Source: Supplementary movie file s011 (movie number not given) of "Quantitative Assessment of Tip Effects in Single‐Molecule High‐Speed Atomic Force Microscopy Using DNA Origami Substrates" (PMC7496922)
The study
The authors use triangular DNA origami carrying biotin as a single-molecule assay to ask whether the scanning tip in high-speed atomic force microscopy (HS-AFM) affects protein-ligand binding. Each triangle has a single biotin in the centre of each of its three sides (trapezoids) and a biotin pair near one corner of each side, giving six streptavidin binding sites.

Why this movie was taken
It is one of a series recorded at different line rates and set point ratios. Origami on mica were incubated with excess streptavidin for at least 1 h, then scanned continuously in liquid. No cells or fluorescent markers are used; the colour scale is presumably height, brighter being higher. Streptavidin on the origami appears as small spots. Single panel, 1 × 1 µm, free amplitude 3.3 nm; printed clock 10 to 604 s, about 10 s per frame. This timing fits a 50 Hz line rate at 512 lines; the set point ratio (0.7, 0.8 or 0.9) is unsure. Scale bar 200 nm.

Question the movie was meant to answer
Does streptavidin occupancy of the single-biotin and paired-biotin sites change or stay the same during continuous scanning?

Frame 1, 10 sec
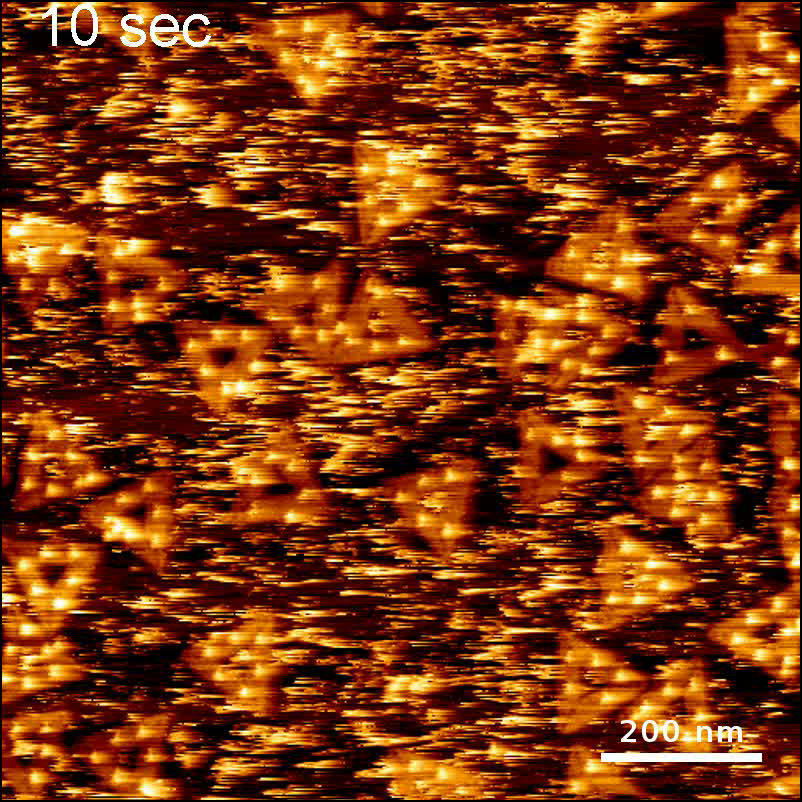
Each DNA origami triangle is a folded DNA sheet of three trapezoids around a central opening, held flat on mica probably by cations bridging its phosphates to the negatively charged surface. It displays six streptavidin sites: a lone biotin mid-side and a biotin pair near a corner of each side. Streptavidin is a tetramer about 5 nm across with four biotin pockets. In other work a single bond normally lasts hours to days, and a pair can hold one tetramer through two pockets, so a protein that loses one bond can stay tethered and rebind. Ten minutes of scanning therefore asks whether tip forces speed unbinding, most likely at the lone biotins.

At the start the sites are already well occupied: most triangles carry several discrete bumps along their sides, some close to the full six, while a few seem to have gaps. Which site is which cannot be assigned securely on every triangle. The short streaks across the bare mica are probably unbound streptavidin moving, or being pushed, between scan lines. They also speckle the mica inside some triangle openings, whereas other openings are clear. Bound proteins, by contrast, hold still over many lines. Such a mobile pool could refill vacated sites, so stable occupancy alone would not rule out turnover.

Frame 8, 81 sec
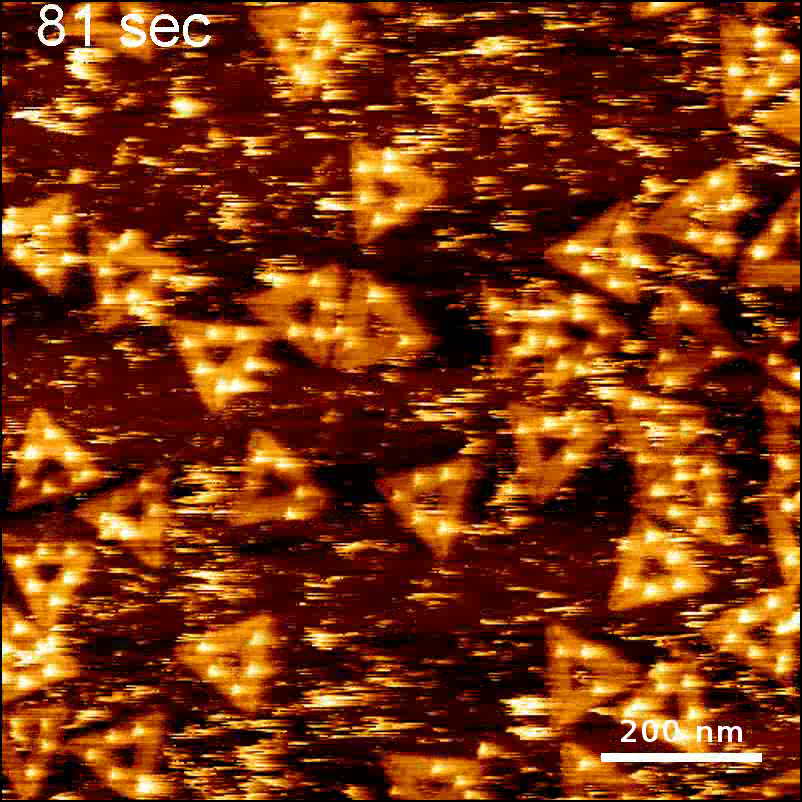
The loosely held streptavidin on the mica thins out over these 70 s, and the first changes at binding sites appear while most sites keep their protein. Streaks between the triangles grow sparser, and several central openings that were speckled now look clear. Repeated tip passes are probably sweeping weakly adsorbed protein aside or back into solution, though spontaneous desorption would look similar.

Two bumps vanish completely while the other bumps on the same origami stay bright, so these are local vacancies and not a loss of image contrast. A mid-side site on the lower-right triangle is empty from 40 s, and a near-corner site on the triangle at the upper edge is empty from 71 s. The streptavidin has probably come off; whether the tip pulled it cannot be seen.

The origami are not rigidly pinned either. The left of the two well-separated central triangles turns by about 20° between 20 and 40 s and swings most of the way back by 71 s, still carrying bumps on its arms. A triangle right of centre turns about 20° more gradually by 81 s. Their cation bridges to mica therefore yield while most biotin bonds hold. The right central triangle keeps its pose and its bumps.

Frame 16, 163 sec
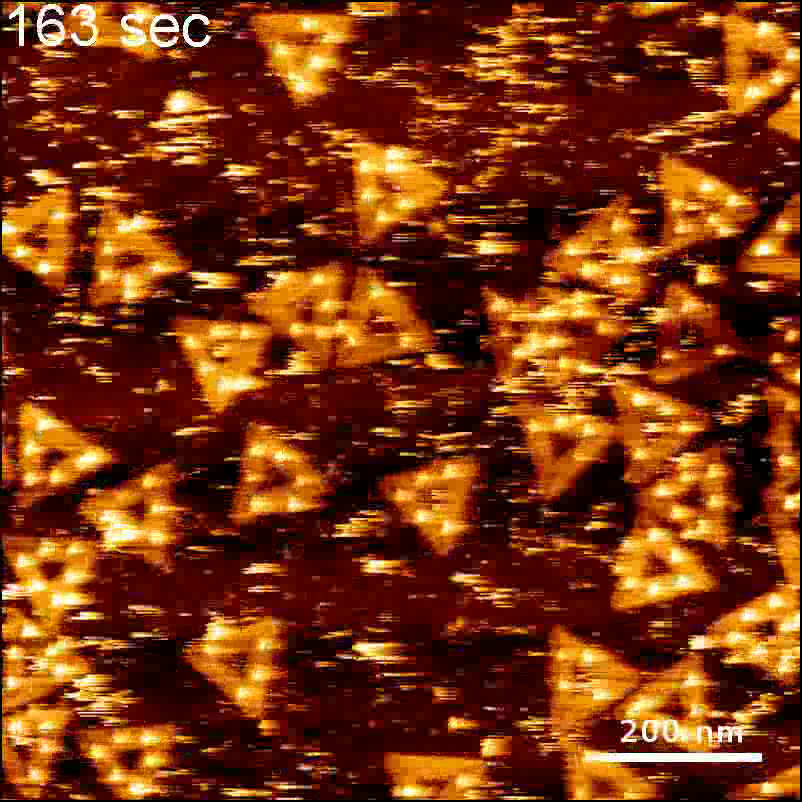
Streptavidin sites now show both loss and return. The mid-side site that emptied on the lower-right triangle is filled again by 92 s and stays bright, most simply by a new or re-bound tetramer from the excess protein. The lower-left triangle loses one mid-side bump between 133 and 143 s, and that site is still empty at 163 s although its other bumps stay bright. Most sites elsewhere, including those of the right central triangle, do not change, so vacancies are the exception.

The origami also keep shifting on the mica without shedding most of their protein. The clearest case is a triangle in the upper right group, which swings to a new orientation between 92 and 112 s and still carries several bumps. A triangle at the left edge also turns, more modestly. Tip drag could drive these turns, though thermal motion on weak cation bridges would look similar.

Loose protein thins further over the lower mica, yet streaks persist above, and some openings that were clear, including that of the isolated upper triangle, now hold spots. Mobile streptavidin still reaches the origami, which is what refilling requires.

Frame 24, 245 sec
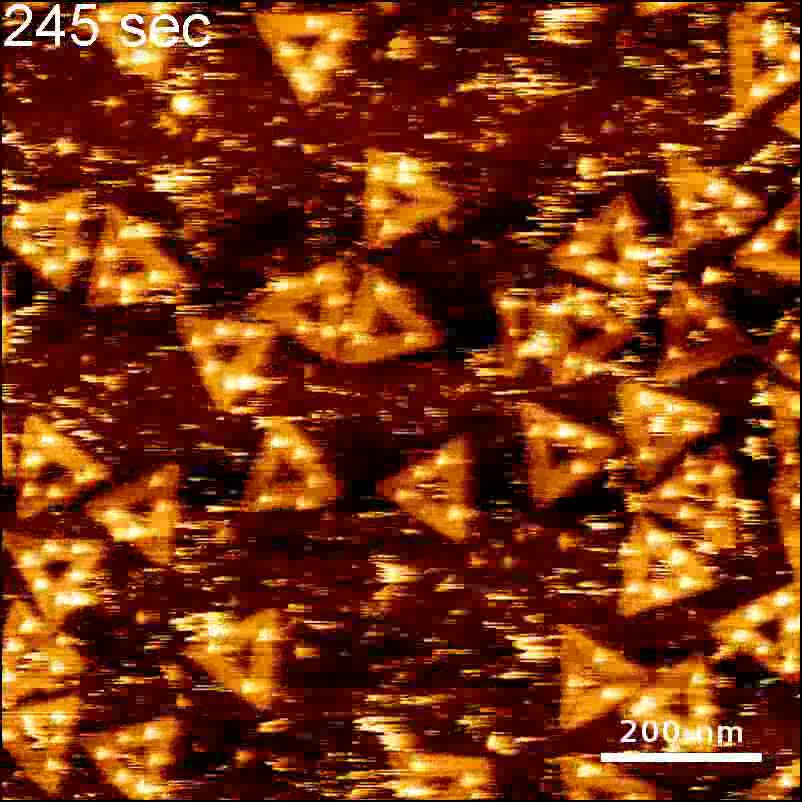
Several origami lose a single streptavidin in this interval while their other sites stay filled. The lower-left triangle loses a second mid-side bump at 174 s, the lower-right triangle loses a near-corner bump at 225 s, and the left central triangle has an empty mid-side site by 245 s. On the right central triangle one mid-side bump fades from about 204 s and is almost gone by 245 s. The often-turning triangle to its right shows reversal: a mid-side bump is missing at 184-204 s and back by 215 s. A tetramer held by one biotin can probably leave in a single step, whereas a site with a biotin pair should need both bonds, or one if a strand was missing, to fail; yet near-corner sites are not immune.

The origami go on pivoting. The right central triangle turns by about 12° between 174 and 184 s, then largely holds, and its right-hand neighbour turns by about 10° between 215 and 235 s. Such separate, stepwise turns suggest that individual cation bridges give way and re-form, whether pushed by the tip or by thermal motion. They show no consistent timing with the losses.

Loose streptavidin persists in shifting patches, so the early thinning has not continued as steady depletion. The right central triangle's opening stays streaky, probably because mobile protein is confined there by the DNA frame.

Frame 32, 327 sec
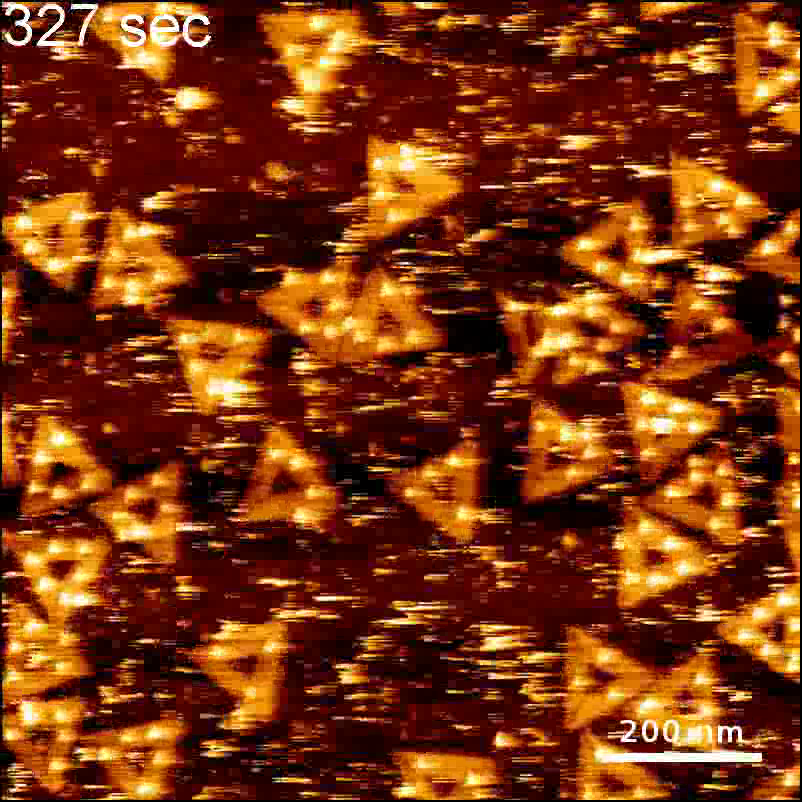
Individual streptavidin sites switch off and on while the origami frame stays put, so release and refilling can be followed directly. A mid-side site on the lower-right triangle is low or empty at 256-296 s and filled again by 307 s, with its pose unchanged. On the isolated upper triangle one mid-side bump is missing from 245 s on, and a second is gone at 276-317 s but back by 327 s. The left central triangle's near-corner bump on its lower side is absent at 317-327 s. The right central triangle's faded mid-side site stays empty. The returns probably reflect capture of a tetramer from the excess pool, since the image cannot tell the old molecule from a new one.

The often-turning triangle beside the central pair turns by about 15° between 296 and 327 s and keeps several bumps, so its cation bridges to mica probably still break and re-form. The lower-left triangle has a kinked lower corner at 327 s; it most likely shifted while being scanned, although real bending of the DNA cannot be excluded.

The right central triangle's opening stays streaky while the left one's stays clear under the same scanning, which supports local trapping of mobile protein. Streaks also reappear on mica that was nearly clear at 296 s, so loose streptavidin remains available to refill sites.

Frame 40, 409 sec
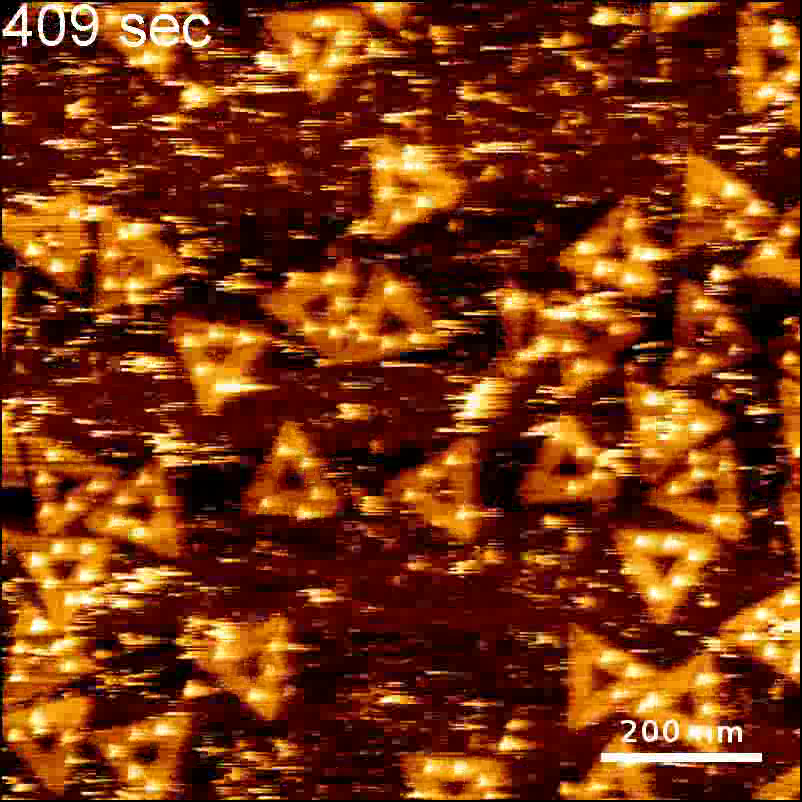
Emptied streptavidin sites refill during this interval. The left central triangle's lower-side bump, absent at 327 s, is back by 358 s. A mid-side site on the lower-left triangle fills at 358 s after more than 170 s empty, and one on the isolated upper triangle fills by 399 s after about 150 s empty. Each returns at its old place on the DNA, as specific capture by the same biotin would produce. Loss continues elsewhere: a mid-side bump on the lower-right triangle disappears at 399 s, and a near-corner bump on a triangle in the upper right group is gone by about 348 s. Occupancy is therefore a running balance of release and capture.

The origami also keep stepping between orientations. The lowest triangle of the tight right-hand group turns to point downward between 327 and 358 s, then holds that pose with bumps along all its sides. The often-turning triangle right of centre swings by about 15-20° between 378 and 409 s, and its opening is clear.

The lower-left triangle's kinked corner is straight again by 337 s, which favours movement during the scan over lasting DNA bending. Protein stays crowded at its upper-left corner, probably loose streptavidin caught at the edge, since it lies off the biotin positions. Shifting patches and a bright clump near the right-hand cluster show that loose protein persists.

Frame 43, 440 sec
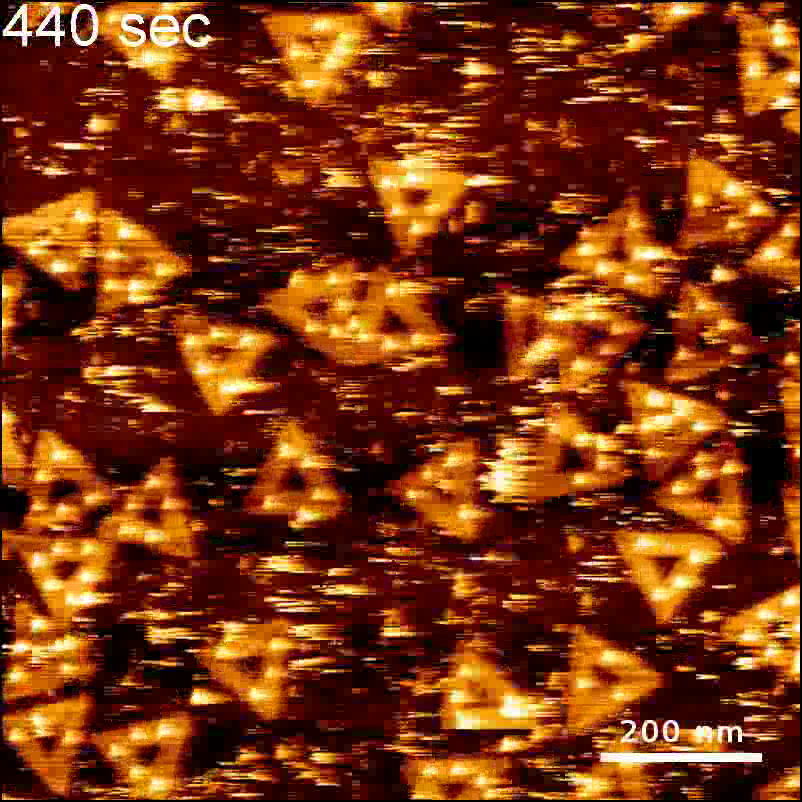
A whole origami has now shifted across the mica, a larger failure of DNA-mica contact than the earlier pivots. The two triangles touching at the lower right stay paired through 430 s; by 440 s the right one is gone and a triangle lies on the other side of its partner, about 240 nm away. It is probably the same origami, pushed by the tip or briefly lifted off and re-adsorbed, although a different one landing from solution is possible. Its base ends abruptly along a scan line, so it may have moved again during imaging. The partner left behind keeps its orientation, and its mid-side site, empty at 399-430 s, is filled again at 440 s.

The isolated upper triangle also turns by nearly 20° to point downward between 419 and 430 s. The loose clump near the right-hand cluster is gone by 419 s, while protein builds up at the left corner of the often-turning triangle, perhaps the same material caught at its edge. The two central triangles hold their streptavidin steady over these 30 s: filled sites stay filled, and the mid-side site that each has vacant stays empty.

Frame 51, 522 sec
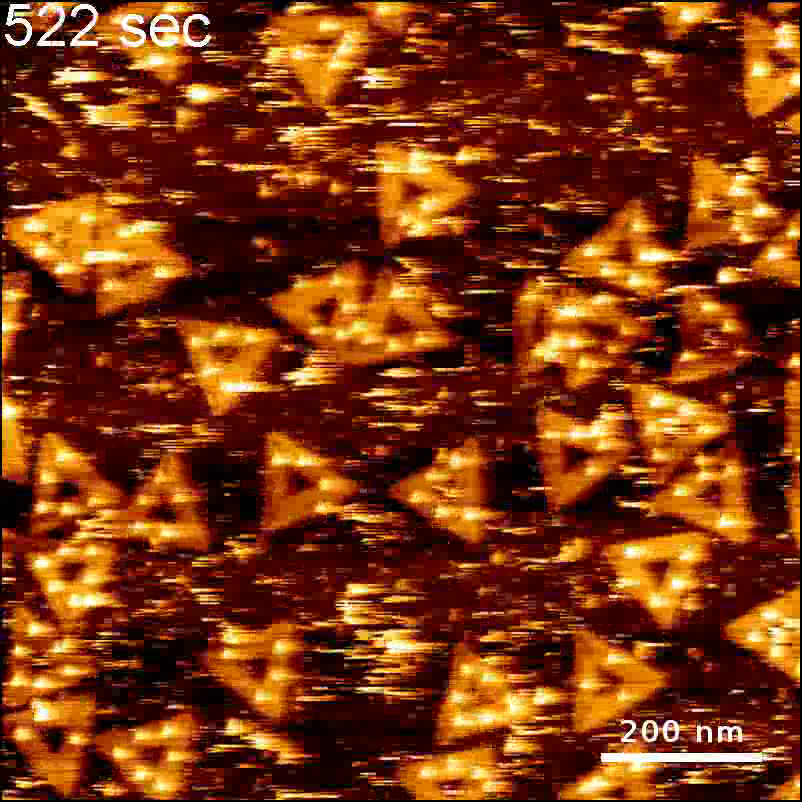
Streptavidin sites go on exchanging as the origami pivot. On the right central triangle the mid-side site that had stood empty for more than 200 s is filled from 471 s, at a nearly unchanged pose, so capture from the surrounding protein can restore a site even under continuous scanning. Losses run alongside: the triangle at the upper edge loses a second near-corner bump by 450 s, the left central triangle's lower-side bump disappears again by 522 s, and the isolated upper triangle briefly lacks a mid-side bump at 512-522 s.

The left central triangle swings by about 20° between 491 and 512 s and keeps its other bumps, so its cation bridges still slip. The isolated upper triangle and the often-turning one both reorient between 440 and 450 s, then largely hold. As the latter turns, the clump at its left corner disappears and a similar patch appears below it, then disperses. This favours loosely caught protein over specific binding. Another loose patch gathers on the lower mica by 522 s.

The relocated origami is complete by 450 s and remains at its new position with several bumps, so it has re-anchored.

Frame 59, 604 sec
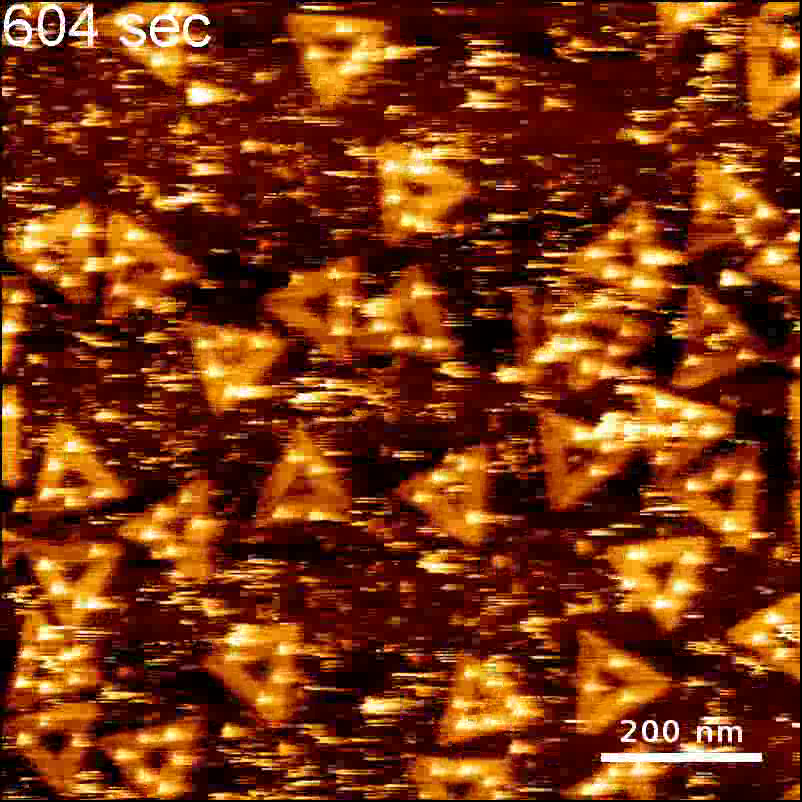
The last 80 s bring further streptavidin losses, so the origami end with fewer filled sites than they began with. The often-turning triangle loses a near-corner bump at 552 s, the isolated upper triangle loses a mid-side bump at 573 s, and the right central triangle's refilled mid-side site empties again by 593 s. The left central triangle loses a near-corner bump by 583-593 s, while its lower-side site, empty at 522 s, is filled again by 593 s. Other bumps on the same triangles stay bright throughout, so the vacancies are real at this resolution. Over the whole movie, in thirteen origami whose sites can be followed, filled sites fall from about 84% at 30 s to about 70% at 604 s. The decline comes from many single losses only partly offset by returns. Tip force is a likely contributor, but this movie has no unscanned area for comparison.

Origami also part from neighbours. The closely packed pair at the left shows a clear gap by 593-604 s, and the pair above centre opens in the same interval as its right member turns. The left central triangle turns by about 20° between 552 and 563 s, while its left neighbour swings and creeps downward. The right central and lower-right triangles keep their poses yet both have lost protein during the movie, so a pivot is not needed for unbinding.

The patch on the lower mica disperses by 532 s, but loose protein is crowded between two origami at the right at 604 s.

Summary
Each DNA origami triangle offers six biotin sites to streptavidin and lies on mica, probably held by cation bridges. Unbound streptavidin moves as streaks across the surface; this loose pool thins until about 163 s, probably through tip sweeping or desorption, then persists in shifting patches.

Bound streptavidin is not static. Followed in the frame of each origami, single bumps vanish and sometimes return at the same place while their neighbours stay bright. The lower-left triangle loses mid-side proteins at 143 and 174 s and regains one at 358 s. The right central triangle's mid-side site empties over 204-256 s, refills at 471 s and empties again by 593 s. Some near-corner sites empty for good, as at 71 and 450 s on the triangle at the upper edge.

The origami themselves pivot by about 10-20° at a time, occasionally more. One vanishes from its partner's side by 440 s and probably reappears about 240 nm away, where it stays. Two closely packed pairs open by 593-604 s. Most bumps survive these moves, so DNA-mica contacts usually yield more readily than biotin-streptavidin bonds.

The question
Occupancy changes. In thirteen origami with 77 readable sites, about 84% are filled at 30 s and about 70% at 604 s, with roughly 30 losses and 20 gains in between. The dense protein at 10 s makes the very first frame uncertain. The two site types can be told apart in most of these triangles by the threefold pattern: three bumps near the mid-sides (single biotins) and three nearer the corners (pairs). Both types lose protein overall. Mid-side sites switch about twice as often, with about 21 losses against 11, and more often refill. That fits weaker single-biotin binding, but the sample is too small for a firm difference.

A free single bond releases at about 6 × 10⁻⁵ per second or slower (PMC5716544), so only about 4% should open in ten minutes; the losses seen here are much more frequent. Tip force is the likely cause. A later study reports fluctuating sites and falling occupancy during faster HS-AFM, mostly at single biotins, and cites this work for tip damage to monovalent binding (PMC11475364). This movie alone has no unscanned control, and linker or strand damage would look the same as unbinding. Refilling from the excess protein hides part of the release.

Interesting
1. Vacant mid-side sites refill after tens to hundreds of seconds, while several near-corner sites that empty stay empty. Losing a pair may sometimes mean losing or damaging its DNA strands, so there is nothing left to rebind. The switching is clear; that explanation is a guess. Adding fresh or labelled streptavidin after scanning would show whether the dead sites still carry biotin.

2. Losses occur on origami that do not move, such as the lower-right triangle, and turning origami often keep all their bumps. Unbinding and slipping on mica may therefore be separate responses to the tip. Varying set point and pausing the scan would separate tip force from thermal release, and varying magnesium would test the cation bridges.

3. Loose protein gathers in openings and at corners, then disperses, as beside the often-turning triangle at 440 s. DNA edges may trap streptavidin and raise its local concentration near biotin sites. I am confident of the patches, less so of their composition or effect. Biotin-free origami and washed-out streptavidin would test trapping and refilling.

